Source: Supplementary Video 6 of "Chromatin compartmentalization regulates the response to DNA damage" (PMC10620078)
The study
The authors use DIvA cells, human U2OS cells in which adding hydroxytamoxifen (OHT) lets the AsiSI enzyme cut the genome at known sites. They study how the resulting DNA double-strand breaks and the surrounding chromatin are arranged in the nucleus, and by what physical mechanism.

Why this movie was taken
It is one of six live-imaging examples of 53BP1-GFP, a fluorescent DNA repair protein that accumulates in foci at break sites. Grey/white signal is 53BP1-GFP. The single panel is a 3D rendering, in a wire-frame box, of a small cropped nuclear volume imaged by super-resolution random illumination microscopy (RIM). Printed axes are in micrometres (about 4 in Y, 2.5 in X, 3.5 in Z). Volumes are 40 s apart for 38 min 40 s (58 frames); no clock is shown. Bleaching and 3D drift were corrected. Cells were imaged after break induction, but the exact delay for this example is not stated.

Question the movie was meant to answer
How do 53BP1-GFP foci behave over time in the living nucleus, in number, position, size and shape, and in relation to one another?

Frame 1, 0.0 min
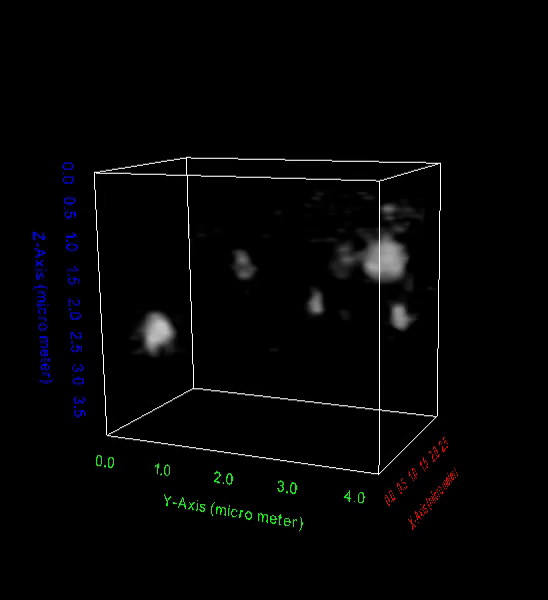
Each bright body is a chromatin domain around one or more DNA breaks, coated with 53BP1-GFP. From other work, the kinase ATM phosphorylates H2AX across up to a megabase around a cut. MDC1, RNF8 and RNF168 then lead to ubiquitination of H2A, and 53BP1 binds that mark together with methylated H4. 53BP1 also oligomerises, restrains end resection and favours end joining, and its foci can behave like droplets that fuse and split [PMC9602295]. Damaged domains can move through the nucleus and cluster; the movie asks whether and how they meet, and whether they then stay separate, share material or fuse.

The damage response is already established here, since 53BP1 has gathered into discrete foci of very different sizes. The largest is nearly round and roughly 0.7 µm across, probably several break domains already joined, though one heavily loaded domain could look similar. A dimmer, irregular focus lies beside it, apparently joined by a faint bridge, which could be an early or partial contact, or overlap along the viewing direction. Another sizeable focus sits alone roughly 3.5 µm away, and three smaller, elongated ones are well separated, perhaps single domains. Faint patches above the largest focus may be weak 53BP1 accumulations or background. One frame cannot show whether any pair is approaching or separating.

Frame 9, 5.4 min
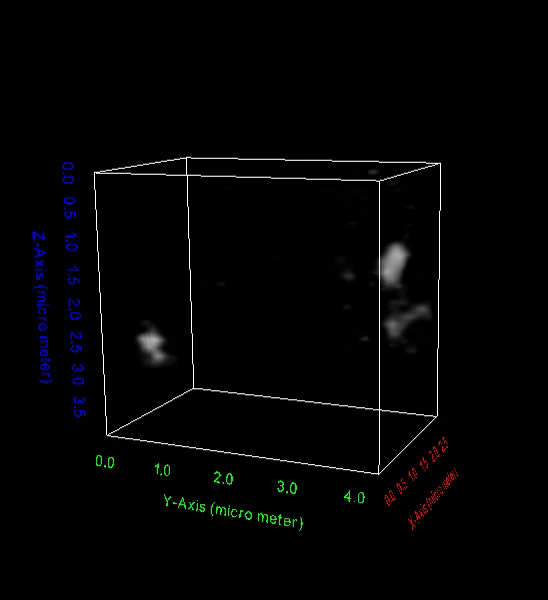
The damaged domains keep their broad arrangement but reshape from one volume to the next, as expected if 53BP1 sits on flexible, jostling chromatin rather than a rigid scaffold. The focus below the largest one changes shape most, going from a compact body to a stretched, branched one by 4.7–5.4 min. It may be unfolding or made of several subdomains, and it stays separate from its large neighbour. The isolated focus loses more than four fifths of its signal at 2.0 min, regains most of it one volume later, and is lobed and about half as strong by 5.4 min. A loss undone in 40 s is more likely movement partly out of the crop than repair followed by fresh 53BP1 loading.

No fusion is evident. The dim companion of the largest focus shifts and fragments, and is nearly gone at 5.4 min. Its bridge comes and goes, so the earlier suggestion of an early contact is weakened.

The largest focus already shows a bright, straight edge at 0.7 min, probably where the crop cuts it. It is still broad at 4.7 min and much narrower at 5.4 min, which may be movement through that cut as easily as compaction or 53BP1 loss. One small focus vanishes after the first volume, but another disappears, returns by 4.7 min and disappears again, so absence alone does not show completed repair.

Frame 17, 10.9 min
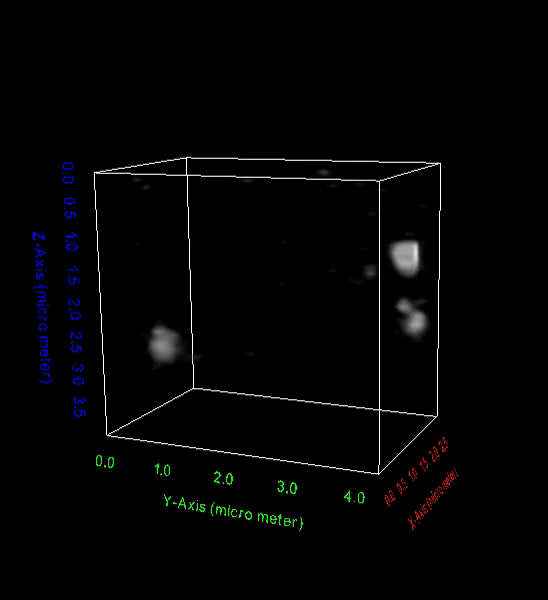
The damaged domains remain separate foci, but the crop shows less and less of the largest one. It is narrow at 6.1–6.8 min, recovers to only about two thirds of its early projected area by 7.5–8.8 min, and shrinks again at 10.2–10.9 min. Over the same time it lies closer to the crop face and repeatedly shows a straight, bright side, so partial exit explains the loss better than compaction, and its size cannot be read reliably.

The focus below breaks into faint pieces by 7.5 min and stays weak through 10.2 min, then reappears at 10.9 min as a bright body with a small lobe. Return to the same neighbourhood argues against completed repair. Chromatin carrying this domain may have moved out of the volume and back; 53BP1 dispersal and regathering is possible, but a return this abrupt makes it less likely.

The companion, nearly gone earlier, appears beside the largest focus at 8.8 min and again, fainter, at 10.2 min, without merging: at most brief approaches. The isolated focus more than doubles its signal at 6.1 min, as a broad triangular body, then becomes more compact and by 10.9 min has about half that signal. Its subdomains may draw together, but so large a swing also suggests that different amounts of it lie inside the crop.

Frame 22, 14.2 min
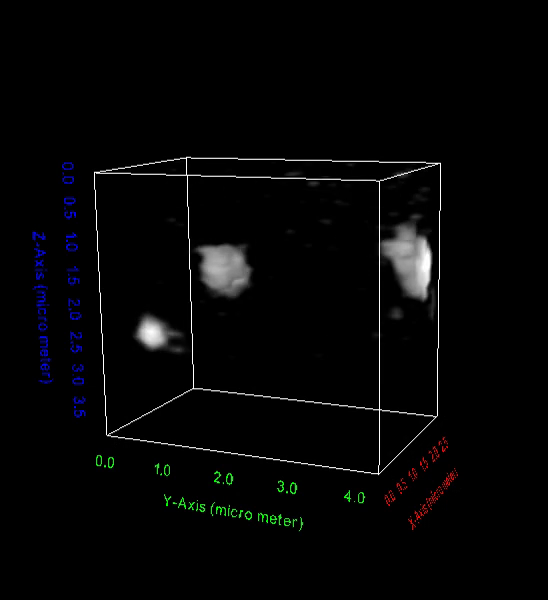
A sizeable damaged domain becomes visible between the isolated focus and the largest one. It is absent at 10.9 min, small at 11.5 min, and grows most by 12.9 min, reaching roughly 0.8–0.9 µm across at 14.2 min. Most likely an existing repair domain is moving into the cropped volume: it enlarges in place, with a smooth, evenly bright face at 12.2 min like a cut surface, and no smaller foci join it. New 53BP1 loading or condensate growth is possible, but this would be fast for building so large a focus.

The largest focus grows at the same time. Its projected area and signal about triple between 10.9 and 14.2 min, as it becomes irregular, extends downward and shows a saturated face against the crop. Two domains several micrometres apart enlarging together fits one shift of the nucleus bringing more of both into view better than independent 53BP1 loading at each. The focus below, restored at 10.9 min, frays and shrinks to faint remnants near the edge, so fusion with its large neighbour is not shown. The isolated focus brightens and stays compact, with brief thin projections, and remains separate from the newcomer.

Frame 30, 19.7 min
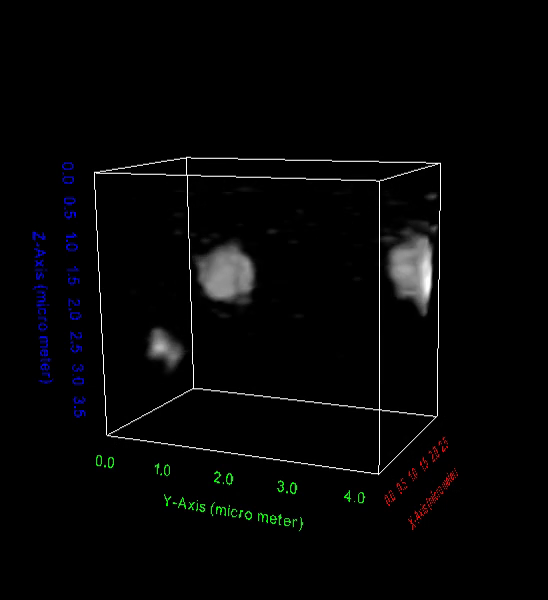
The domain that appeared around 11–13 min is now settled, holding its place between the other two and fluctuating around a slightly larger size, roughly 0.9 µm. Fast arrival followed by a near-plateau fits a repair domain that moved into the volume better than steady 53BP1 loading, though condensate growth that has levelled off remains possible. A groove recurs on its side facing the largest focus; it may separate subdomains, or be where the crop cuts the focus.

The largest focus goes on expanding to a maximum at about 17 min, roughly 1.2 µm tall with its bright cut face about 1 µm high, and then shrinks a little by 19.7 min. Much of this domain was therefore hidden earlier, and part of it still lies beyond the cut. The remnants below it fade.

The isolated focus loosens. It is compact and bright until 14.9 min, larger at 15.6, indented at 16.3, two-lobed at 17.0 and branched at 17.6, then smaller and dimmer by 19.7 min. Its earlier compaction was therefore reversible, as expected if flexible chromatin links its subdomains. Unfolding alone would spread the signal, so the final shrinkage suggests some 53BP1 release or partial movement out of the crop. The three main foci remain apart, with no fusion.

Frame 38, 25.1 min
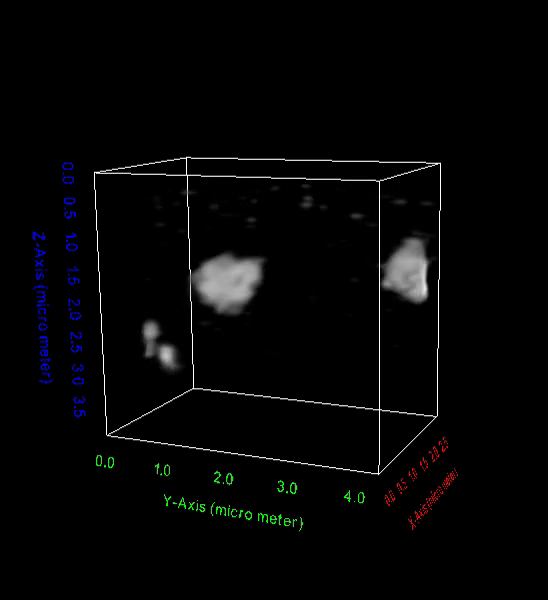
The isolated repair domain now resolves into two 53BP1 bodies. It stretches at 20.4 min, shows two pieces at 21.0–21.7, dims to one faint streak at 22.4, is branched at 23.1, brightens as two touching lobes at 23.7 and is two-part again at 24.4–25.1 min. The recurring split supports the idea of subdomains on linked, flexible chromatin. It could also be two break domains that had been touching, and the dark gap need not mean the chromatin between them is broken. Their renewed brightness argues that the earlier dimming was not steady repair-related loss of 53BP1.

The middle domain widens to about 1.2 µm with little gain in height, its outline becomes angular, and its signal rises by about a third. No smaller focus joins it, so further entry into the crop is likelier than fusion or reshaping alone.

A small 53BP1 patch appears beside the largest focus, faint at 20.4 min and clearest at 21.0–21.7; it then fades, flickers at 24.4 and is gone by 25.1. It lies against a crop face, so it probably moved in and out. The largest focus sends a projection toward its side at 23.7–24.4 min, but no merging is seen. The largest keeps changing shape against its own cut face.

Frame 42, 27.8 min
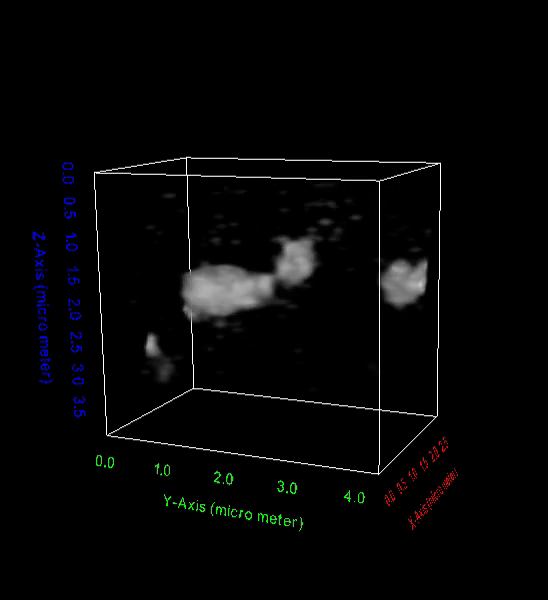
The middle repair domain now reaches toward another 53BP1 focus and touches it, the clearest candidate so far for contact between damaged domains. The newcomer is a small streak at 25.8 min and enlarges over each of the next volumes to about 0.6 µm wide. As with the middle domain earlier, this speed suggests existing damaged chromatin entering the crop more than fresh 53BP1 loading. The middle domain extends a lobe toward it from 25.8 min and itself gains about a quarter in projected area by 26.5 min, before touching anything, so more of it too is probably coming into view. A clear gap at 25.8–26.5 min is replaced at 27.1 and 27.8 by a narrow neck a little over half as bright as the two bodies.

Chromatin motion could bring them together, and 53BP1 self-association could then hold them. Overlap in depth, or one continuous domain entering piecemeal, could look the same. They have not rounded into one body, so fusion is not shown.

The isolated pair fades to fragments at 26.5–27.1 min, then its upper body partly brightens again, so that dimming was again not lasting loss. The largest focus retracts its projections and becomes more compact.

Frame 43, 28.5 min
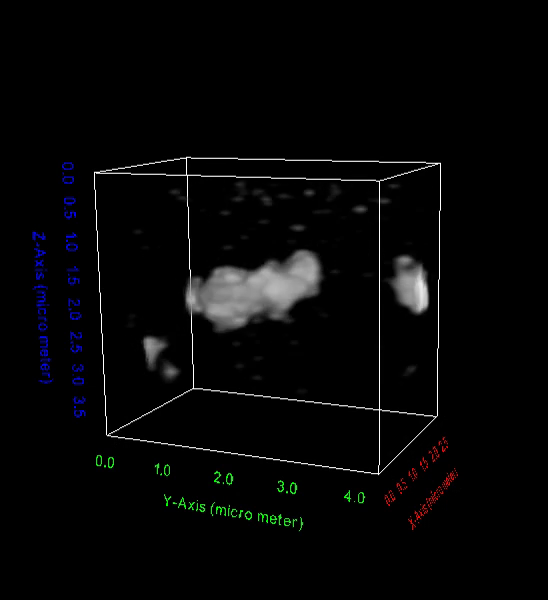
The middle repair domain and its neighbour now form one continuous 53BP1 body about 2.2 µm long, the strongest evidence for fusion so far. The narrow, dim neck at 27.8 min has, one volume later, become a junction roughly 0.6–0.7 µm thick and nearly as bright as the bodies on either side. The neighbour's upper edge has also dropped slightly toward the middle domain, so chromatin movement may have brought the two together, with 53BP1 self-association then bridging their surfaces.

Merging alone should only rearrange the 53BP1 already present, yet the body now shows about a quarter more signal than the two parts did together. Extra damaged chromatin has therefore probably come into view at the same moment, filling in the junction, and a shift exposing an existing connection becomes a serious rival to fusion.

The joined body remains elongated and lobed, and the neighbour is still recognisable as a rounded end. A simple liquid droplet would be expected to round up with time, but tethered chromatin could slow this, and 40 s is too short to judge. Persistence will help separate contact from passing overlap.

The isolated pair brightens again as two separate bodies, while the largest focus narrows against its cut face, probably moving partly out of the crop.

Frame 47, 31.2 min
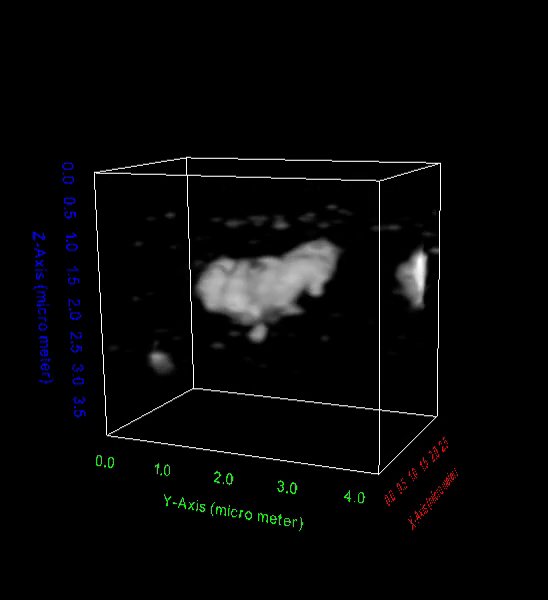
The joined repair domain passes its first persistence test: the middle domain and its neighbour stay connected in every volume for another 2.7 min. The neighbour's rounded end loses its distinct outline and the junction stays broad, so transient contact or chance overlap in depth is now less likely. The body does not round up; it lengthens slightly, to about 2.3 µm, thickens along the old junction and remains lobed. Its projected area grows by a further fifth although no other sizeable focus joins it, so more 53BP1-coated chromatin is probably still entering the crop, and one larger domain exposed by movement stays possible.

53BP1 self-association, or chromatin-bound proteins bridging the two chromatin segments, could hold the domains together while tethered chromatin or a viscous condensate resists relaxation. Bridged chromatin can also fuse, so joining by itself does not identify a liquid [PMC9602295].

Faint 53BP1 fragments hang beneath it at 29.9 min, and a separate spot there brightens to about 0.3 µm by 31.2. It could be a shed piece or a small domain approaching; no merger is shown.

The isolated pair becomes one strand at 29.2 min, then a single compact body by 30.5, favouring linked subdomains that draw together, although the upper part may simply have dimmed. The largest focus fluctuates against its cut face.

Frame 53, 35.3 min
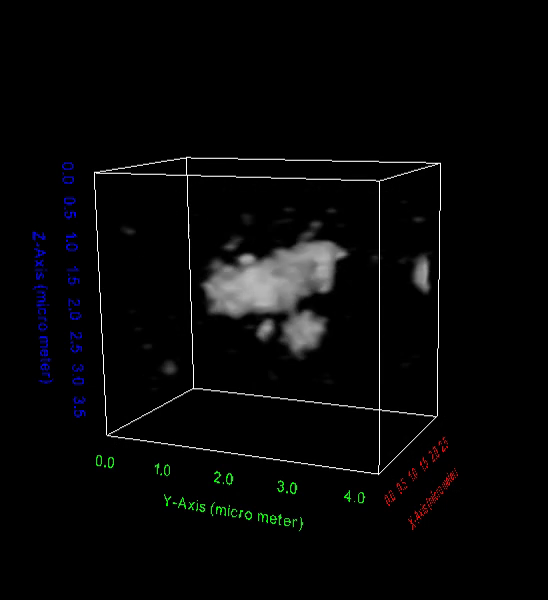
The joined repair domain stays together for nearly 7 min, which makes a passing encounter unlikely. A notch marks the old junction at 31.9 and 33.2 min but fills in again between and afterwards, so the two parts probably still flex as linked chromatin domains. The body remains elongated, about 2.3 µm long, without the steady rounding expected of a freely relaxing droplet; tethered chromatin could resist it, as chromatin is predicted to slow the merging of nucleoli [PMC8613291]. Its growth has now levelled off.

A new 53BP1 focus appears beneath it at 32.6 min and grows to roughly 0.7 µm by 35.3. As with earlier arrivals, entry into the crop is likelier than such rapid 53BP1 loading. Only a narrow gap separates it from the joined body at 33.9–34.6 min, and at 35.3 a faint bridge, less than half as bright as the bodies, spans it: possible contact, but not a broad junction. The small spot is linked by a stalk at 31.9 min, yet a separate spot lies there at 35.3, so no lasting merger is shown.

The isolated focus fades to a faint remnant. The largest narrows toward its cut face as the joined body and the isolated focus both shift about 0.2 µm that way, so it is probably leaving the crop, although 53BP1 loss could contribute.

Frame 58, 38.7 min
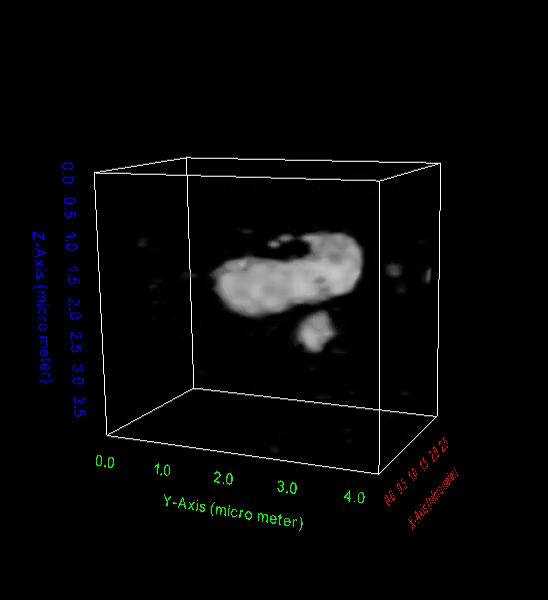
The joined repair domain ends the movie still connected, about 10 min after the broad junction formed, so stable association is now the best reading. Its visible length fluctuates around 2.2–2.5 µm, and it thins at 36.0 min and recovers. An upper-side notch at 36.6 min fills in again, as expected if the parts flex while 53BP1 or chromatin bridges hold them together. At 38.7 min the outline is smoother and the ends rounder, which could be surface relaxation of a condensate, but one end hooks over a dark recess and a single final volume cannot establish it. The body has not become a sphere, consistent with tethered chromatin or high viscosity. Small dark pits come and go and may be 53BP1-poor pockets or noise.

The focus beneath separates cleanly by 36.0 min, then appears to touch the joined body at 38.0 min through a bridge about as bright, relative to its partners, as the neck that preceded the earlier joining. By 38.7 min a clear gap has returned, so even apparent contact need not lead to a lasting union. The small spot beside it dims, brightens at 38.0 and is gone at 38.7 min, without a visible merger.

The isolated focus is no longer visible, and the largest dwindles to a sliver at its cut face. The joined body and the focus beneath move together another 0.2–0.3 µm toward that face, which favours exit of the largest focus; neither disappearance shows completed repair.

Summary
After a double-strand break, ATM-driven H2AX phosphorylation and later histone ubiquitination, known from other work, mark up to a megabase of chromatin. 53BP1 binds there and self-associates, making each damaged domain visible as a focus. Foci are already present at 0.0 min, and they shift and reshape throughout on flexible chromatin. A middle domain appears at 11.5 min, reaches about 0.8–0.9 µm by 14.2 min and about 1.2 µm wide by 25.1 min, while the largest focus triples in area from 10.9 to 14.2 min and peaks near 17 min; both probably moved further into the crop. The isolated focus is compact at 14.2 min, two-part at 21.0–21.7 and 25.1 min and single again by 30.5 min. From 25.8 min a neighbour enlarges beside the middle domain. A gap at 26.5 min becomes a dim neck at 27.1–27.8 min, and by 28.5 min a broad junction joins the two. The joined body gains about a quarter in signal as it forms and grows further until 31.2 min. It persists for about 10 min, roughly 2.2–2.5 µm long, smoother at 38.7 min but never spherical. Another focus appears beneath at 32.6 min, touches the body at 38.0 min and is apart again at 38.7. The isolated focus disappears and the largest shrinks to a sliver, the latter probably by leaving through its cut face.

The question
The movie answers partly. 53BP1 foci are mobile and change shape within 40 s. Two of them approach and stay joined, shown best at 26.5, 27.8, 28.5, 31.2 and 38.7 min. Stable association is the best reading, but the signal gained at joining means one larger domain entering piecemeal remains a serious alternative. A second close pair touches only briefly (35.3 faintly, 38.0 min), and one focus splits and rejoins (21.0–30.5 min). Number and size are answered poorly: total 53BP1 signal in the crop halves by 5.4 min and then rises several-fold, so large foci probably enter and leave, appearance does not show new 53BP1 loading and disappearance does not show repair. The frames do not identify the driving force or show whether the joined domains exchange 53BP1.

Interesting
First, the joined body stays elongated for 10 min, and a notch reopens near the old junction at 31.9 and 33.2 min. Chromatin tethering, high viscosity or protein bridging between chromatin segments could explain this; bridged chromatin can also fuse, so imaging of fusion alone cannot settle it [PMC9602295]. The persistent shape is fairly certain, its cause is not. Photobleaching half the body would test 53BP1 mixing, while labelling two AsiSI loci would show whether the chromatin stays apart.

Second, the lower focus touches the joined body at 38.0 min, through a bridge as bright as the neck seen at 27.8 min, yet is separate one volume later. Contact may need to last longer, or tethers or surface composition may limit fusion; projection overlap is also possible. Confidence is low with one pair; many approaches should be scored for distance, duration and outcome, with and without 53BP1 oligomerisation.

Third, the isolated focus repeatedly divides and reunites, suggesting subdomains on linked chromatin. In other cells, irregular 53BP1 foci also change shape and contain subcompartments [PMC12461648]. Confidence is moderate for the shape changes but low for the linkage, since two neighbouring breaks or partial exit could look similar. Uncropped imaging with labelled loci flanking one AsiSI site could distinguish these.

